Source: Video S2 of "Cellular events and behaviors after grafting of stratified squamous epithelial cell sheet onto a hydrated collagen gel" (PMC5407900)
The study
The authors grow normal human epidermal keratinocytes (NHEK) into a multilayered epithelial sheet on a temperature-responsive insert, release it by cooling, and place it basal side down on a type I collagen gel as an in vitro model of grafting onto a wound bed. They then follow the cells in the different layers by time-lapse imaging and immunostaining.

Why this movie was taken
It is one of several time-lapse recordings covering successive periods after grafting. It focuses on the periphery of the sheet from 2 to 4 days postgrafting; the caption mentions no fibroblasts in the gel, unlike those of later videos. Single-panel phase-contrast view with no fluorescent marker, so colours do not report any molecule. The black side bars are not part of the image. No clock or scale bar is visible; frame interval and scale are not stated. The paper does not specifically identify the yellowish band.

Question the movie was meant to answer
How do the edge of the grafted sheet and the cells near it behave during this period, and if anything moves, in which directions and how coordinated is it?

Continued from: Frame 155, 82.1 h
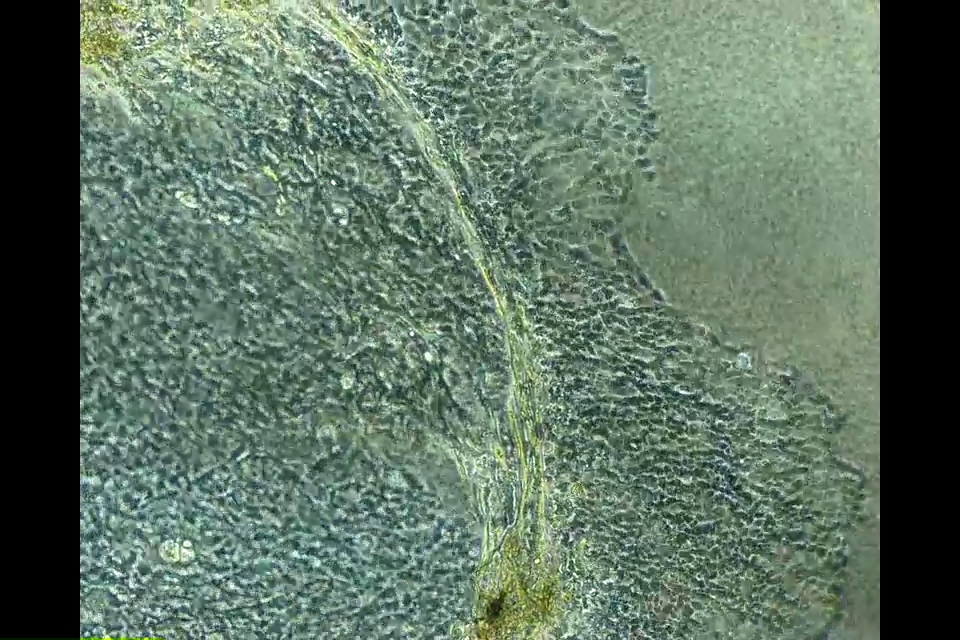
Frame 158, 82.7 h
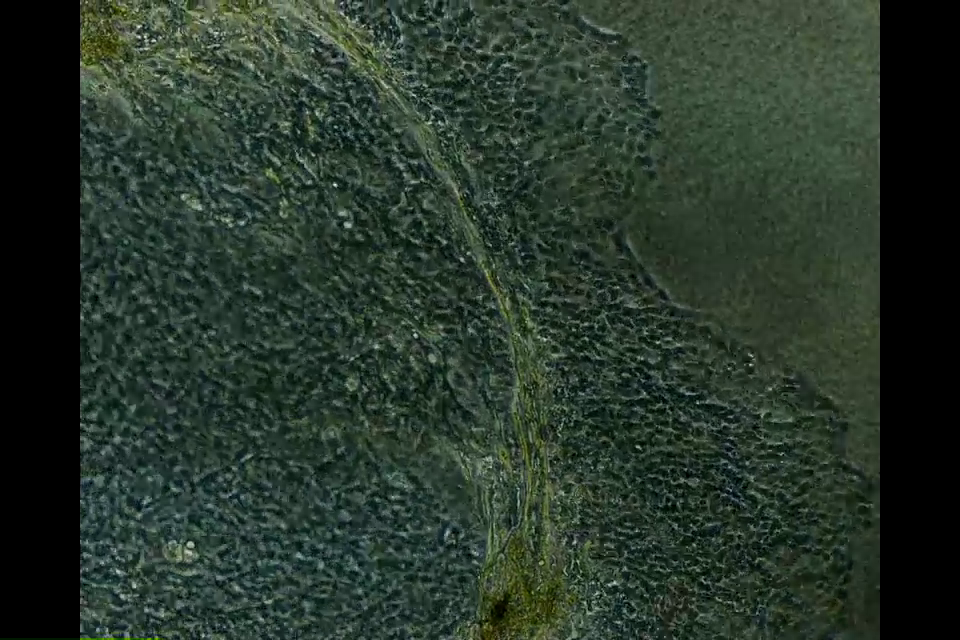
The lower graft probably continues its slow outward creep, with no visible change in behaviour. The knot, rounded cells inside the graft and the lower lobe's front each shifted outward by about half a cell width or less, too little to test again whether the living sheet is stretching toward its edge. Near the top the tissue slid along the margin rather than outward, as in the previous interval. The front, including the indentation, remains unbroken, so cell-cell cohesion appears to hold. The rounded interior cells stay in place among their neighbours without visibly dividing or detaching.

The bright, rounded body at the lower lobe's margin was replaced, between one image and the next some 40 minutes later, by two small dark bodies edged with bright specks, lying about a cell width apart. A keratinocyte that had rounded up and divided would look like this, and so would a dying cell breaking into fragments. Strong dimming and the long gap between images leave both open. The dimming also explains why the elongated cells on the upper lobe's flank look fainter.

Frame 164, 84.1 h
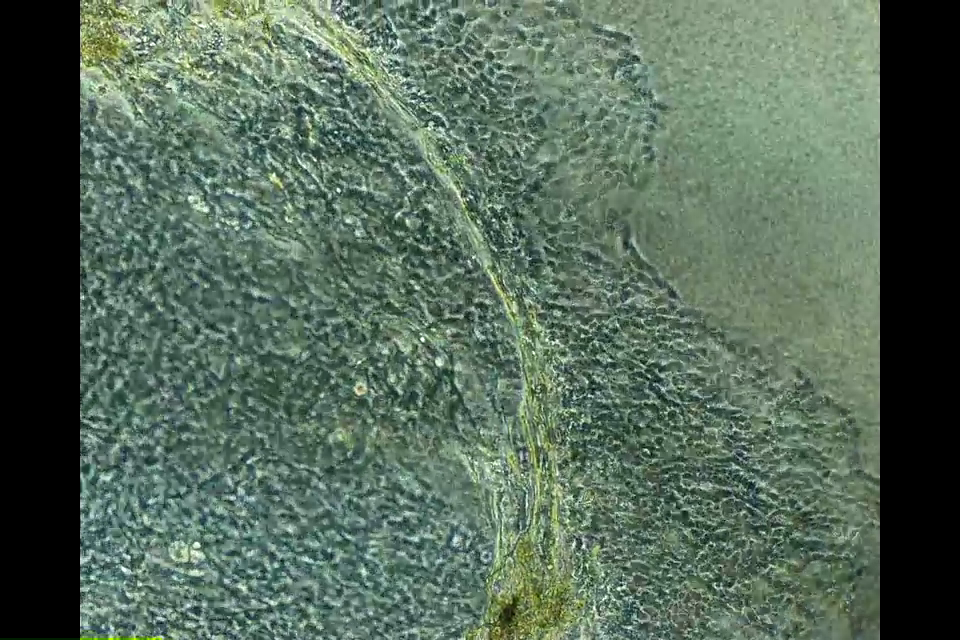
The graft no longer moves outward everywhere. In the lower region the familiar gradient holds: the deep rounded cluster shifted by about a third to half of a cell width, and the knot and lower lobe's front closer to a full one. At the top, the thick band and the tissue just inside it have begun to swing inward while sliding along the margin, and the upper lobe has stopped gaining ground. Its outer cells drift one way along the edge and its inner cells, next to the band, the other, so the lobe is turning like a slow eddy. Traction on collagen probably now pulls different regions in different directions while junctions keep them joined; the front stayed continuous and the indentation barely advanced.

Between the deep cluster and the band, one pale rounded cell became a compact, sharply bright body early in the interval and stayed so while drifting with its neighbours. Nearby rounded cells did not change as much, so brighter illumination alone is unlikely to explain it. Shrinkage of a dying or loosening upper-layer keratinocyte is plausible, though a focus shift could contribute; it did not divide.

The two small bodies at the lower lobe's margin are no longer distinct from their neighbours, so division and death remain open there.

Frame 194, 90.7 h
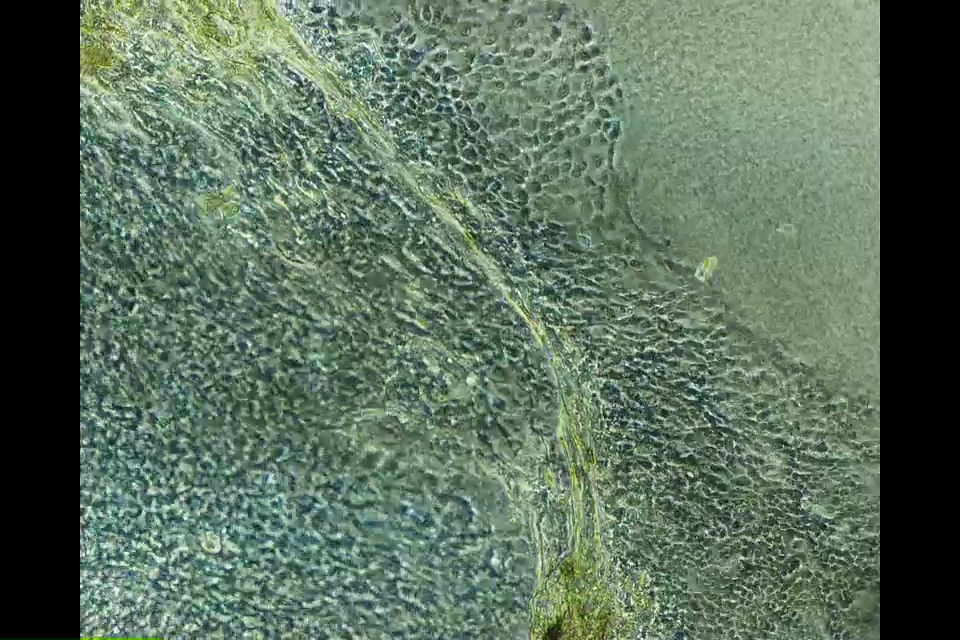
Part of the graft's edge has now given ground, while the rest keeps advancing. Cells inside the upper lobe were drawn inward with the upper band from the start of the interval, while the lobe's rim held its place until about 87.5 h. Between them the lobe's cells were pulled apart: the lobe's area grew by roughly a tenth, and its cells became larger and more widely spaced. The rim then withdrew two or three cell widths, exposing collagen it had covered, and the lobe retreated without shrinking back. This looks more like an anchored edge stretched from behind and then losing its grip than a lobe whose own cells contract, though forces are not measured. The indentation has flattened, and the visible front is still continuous.

Low down, the knot and apron kept moving outward and the deep cluster less so; the lower lobe's tip has left the field. The upper band swung inward and its flecks slid along the margin. The collagen ahead barely moved, so this is not stage drift.

Focus shifted at about 89 h, as floating debris appeared, which sharpens the cell outlines. The compact bright cell of 84.1 h paled to a dull body at that point and then blurred into its neighbours, so shedding is not shown.

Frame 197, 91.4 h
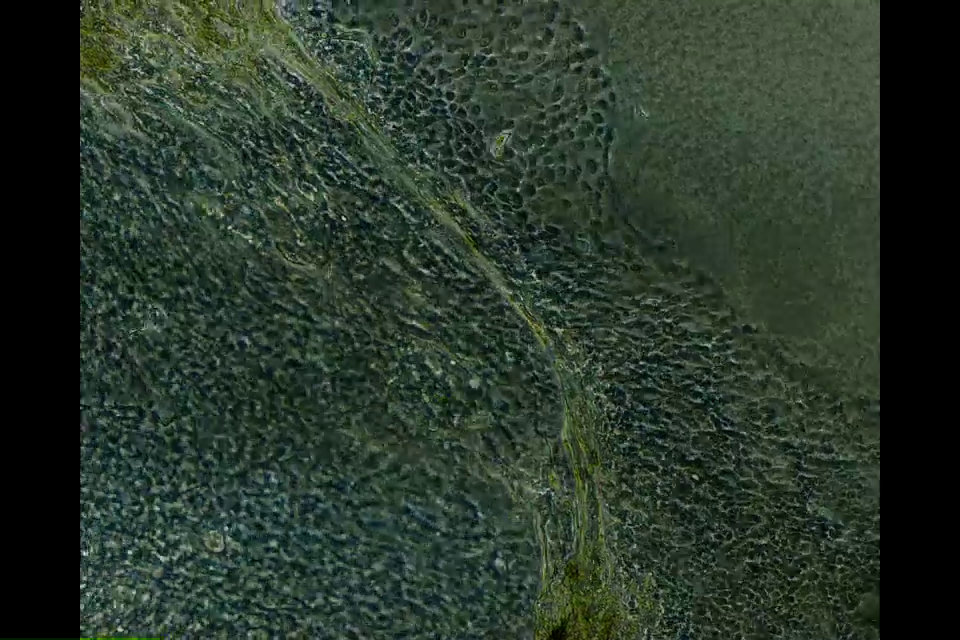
The upper lobe is still giving ground at about the pace of the preceding hours: its rim and the cells just behind it drew back by a third to half of a cell width in this single step. Its cells stay large, separately outlined and widely spaced, with no sign that they shorten as the lobe moves, so it shifts inward as a block together with the upper band. Pull from the tissue behind over a weakened grip on collagen would fit, though one small step cannot test this. The knot and the deep rounded cell crept outward by only a fraction of a cell width, so the opposed movements described at 90.7 h continue. The front remains unbroken, with no cells left on the exposed collagen.

The yellowish fragment at the front vanished while a similar one appeared over the upper lobe, and the patch over the interior largely disappeared. Such abrupt changes, with the cells beneath staying in place, indicate loose material above the tissue, possibly shed upper layers, rather than migrating cells. Dimming explains the darker tissue.

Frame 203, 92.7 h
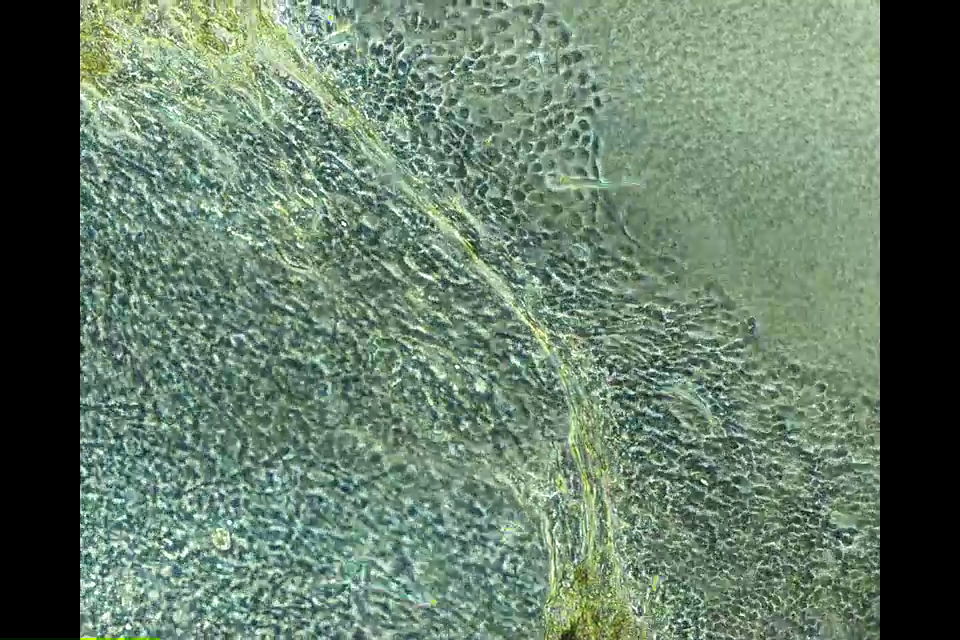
The graft's edge continues to split into two behaviours. The upper lobe is still giving ground, its rim and cells drawing back by roughly half a cell width or slightly more in steady steps, with the upper band moving beside it, while the lower band and the deep rounded cell crept about half a cell width or less outward. Opposite movement within one field, over collagen that barely moves, rules out stage drift as the cause. The lobe's cells remain large and separately outlined, and the lobe keeps its area as it shifts. That favours a pull from the tissue moving inward and along the margin, or weak grip on collagen, over shortening of the lobe's own cells. The front is still continuous, so junctions probably hold even where traction seems to fail.

A long, thin fragment lay beside the lower front in one image and was gone in the next, when a similar one lay across the lobe's rim. It is probably loose, perhaps shed, material rather than a cell crawling ahead. The graft interior brightened with the whole field, so this does not indicate a cell response.

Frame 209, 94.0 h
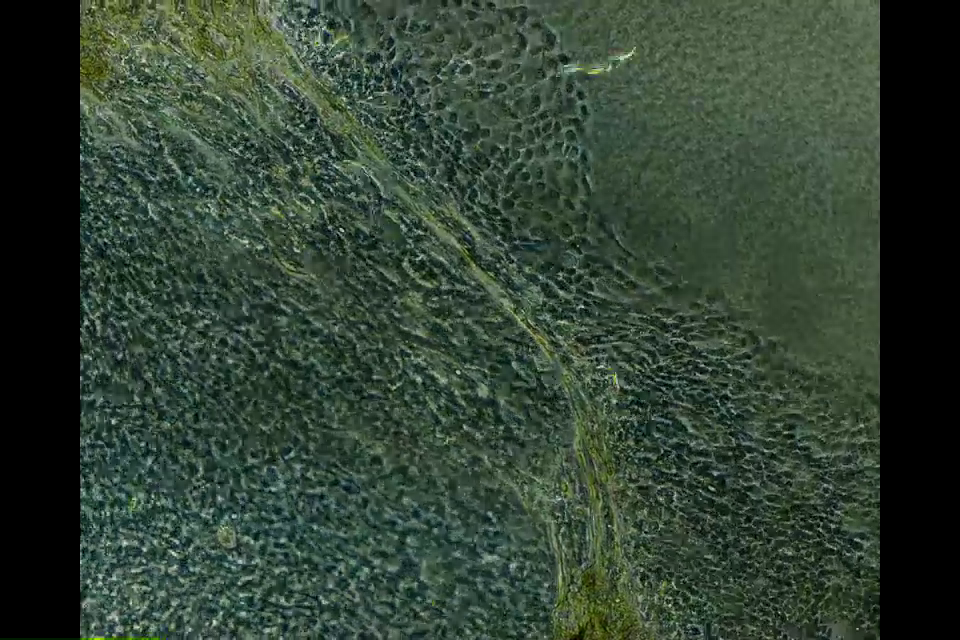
The graft margin is still being pulled two ways at a slow, steady pace. The upper lobe drew back by roughly half a cell width or slightly more, along with the nearby band and, now, the middle of the graft interior, while the lower band and the deep rounded cell crept a similar or smaller distance outward. The whole band also slid along the margin by close to half a cell width. Its middle stretch moved neither in nor out, so the band turns about that region as it slides rather than travelling as a unit. Internal strain in a still-connected sheet would produce this, whether from weak grip above or traction below.

Where the two regions meet, thin elongated cells lie along the concave edge, as expected if tension runs along the margin, though this is only suggestive. The lobe's cells remain widely spaced, and the front remains continuous.

The slender fragment left the rim, and similar pieces appeared over bare collagen and then beside the upper lobe, supporting loose floating material. The darker tissue reflects field-wide dimming.

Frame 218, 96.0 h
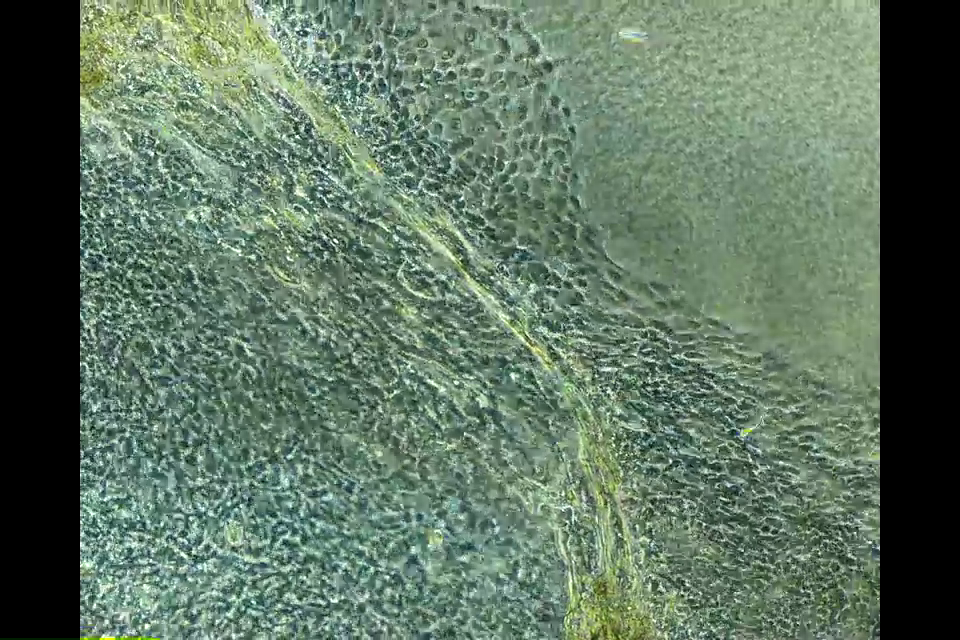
At four days the graft margin is still deforming in two directions while remaining one connected tissue. The upper lobe's rim drew back a further half to one cell width, and the concave edge below it also gave ground, so the retreat now extends into the stretch joining the two regions. The middle of the graft interior moved inward too, by about a third of a cell width, so the reversal is not confined to the edge. The lower band and deep rounded cell again crept outward by about half a cell width or less. Thin cells still lie roughly parallel to the concave edge, consistent with tension along it, and the lobe's cells remain large and widely spaced. Weak grip on collagen or pull from neighbouring tissue could each drive this.

Across the recording, early movement was collective and almost uniform, outward and along the margin; later, regions moved oppositely without the visible front breaking. Junctions thus seem to preserve cohesion even when direction is not shared.

The slender fragment left the rim abruptly, and similar bodies came and went over the tissue, further supporting loose material. The brighter cell outlines follow illumination.

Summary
The graft behaves as a junction-coupled epithelium. Keratinocytes probably generate traction on collagen while cell-cell adhesion keeps neighbours connected; neither was measured. At 48 h an apron of cells already lay beyond the thick band, which is probably the thickened graft margin. Until about 60 h, apron, band and interior moved almost as one, diagonally outward and along the margin, at roughly 0.6 cell widths per hour, over collagen that stayed still. The apron widened, and from about 54-56 h the edge showed two bulges around a concavity. By 67.5 h the upper interior had turned more directly outward, and later the lower region moved fastest near its edge, consistent with stretching. From about 76 h the upper lobe drifted along the margin opposite to the band, forming a slow eddy by 84 h. The upper band then swung inward, stretching the lobe behind a rim that held until about 87.5 h. The rim withdrew two or three cell widths by 90.7 h and kept retreating at a similar pace for hours, while the lower region and deep cells continued outward. The visible front stayed continuous, though the lower lobe's tip had left the field by 90.7 h.

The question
The edge and the cells far behind it move collectively. From 48 to 60 h direction and speed are nearly uniform across the field, with the along-margin component about as large as the outward one, so the movement is not a simple outward spread led by the front row. Coordination then becomes regional: headings diverge by 67.5 h, the upper lobe shears and turns between about 76 and 84 h, and by 90.7 to 96.0 h the upper lobe and nearby interior move inward while the lower region moves outward. Cohesion outlasts shared direction. The nearly still gel texture excludes stage drift as the cause. Phase contrast cannot show which layer moves, where force arises, or whether collagen beneath the cells deforms.

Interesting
1. The upper lobe was stretched before it retreated. Its inner cells were drawn inward for about three hours while its rim held, its area grew by roughly a tenth, and it did not shrink back as the rim withdrew. Loss of grip under pull from behind fits better than contraction of the lobe itself. Keratinocyte sheets freed from their substrate do contract strongly (PMC3599259), so stored tension is plausible. I am confident of the movements, not the cause. Beads in the collagen with traction microscopy, plus myosin II or integrin inhibition, would separate these.

2. By 90.7 h upper-lobe cells look larger and more separately outlined than lower-apron cells. The lobe's expansion suggests flattening or loosened contacts; a focus shift near 89 h sharpens the outlines but the wider spacing was already present. Membrane labelling, confocal height measurements and E-cadherin and involucrin staining would test it.

3. Some rounded cells persisted for hours without visibly dividing and may be dying or loosening upper-layer cells carried by the sheet. One brightened abruptly by 84.1 h and paled near the focus shift, so shedding is not shown. Another body, at the lower lobe's edge, was followed by two small bodies, either a division or fragments. With images about 40 minutes apart, confidence is low. Live caspase reporters, propidium iodide and labelled nuclei imaged in depth and more often would distinguish death, shedding and mitosis.

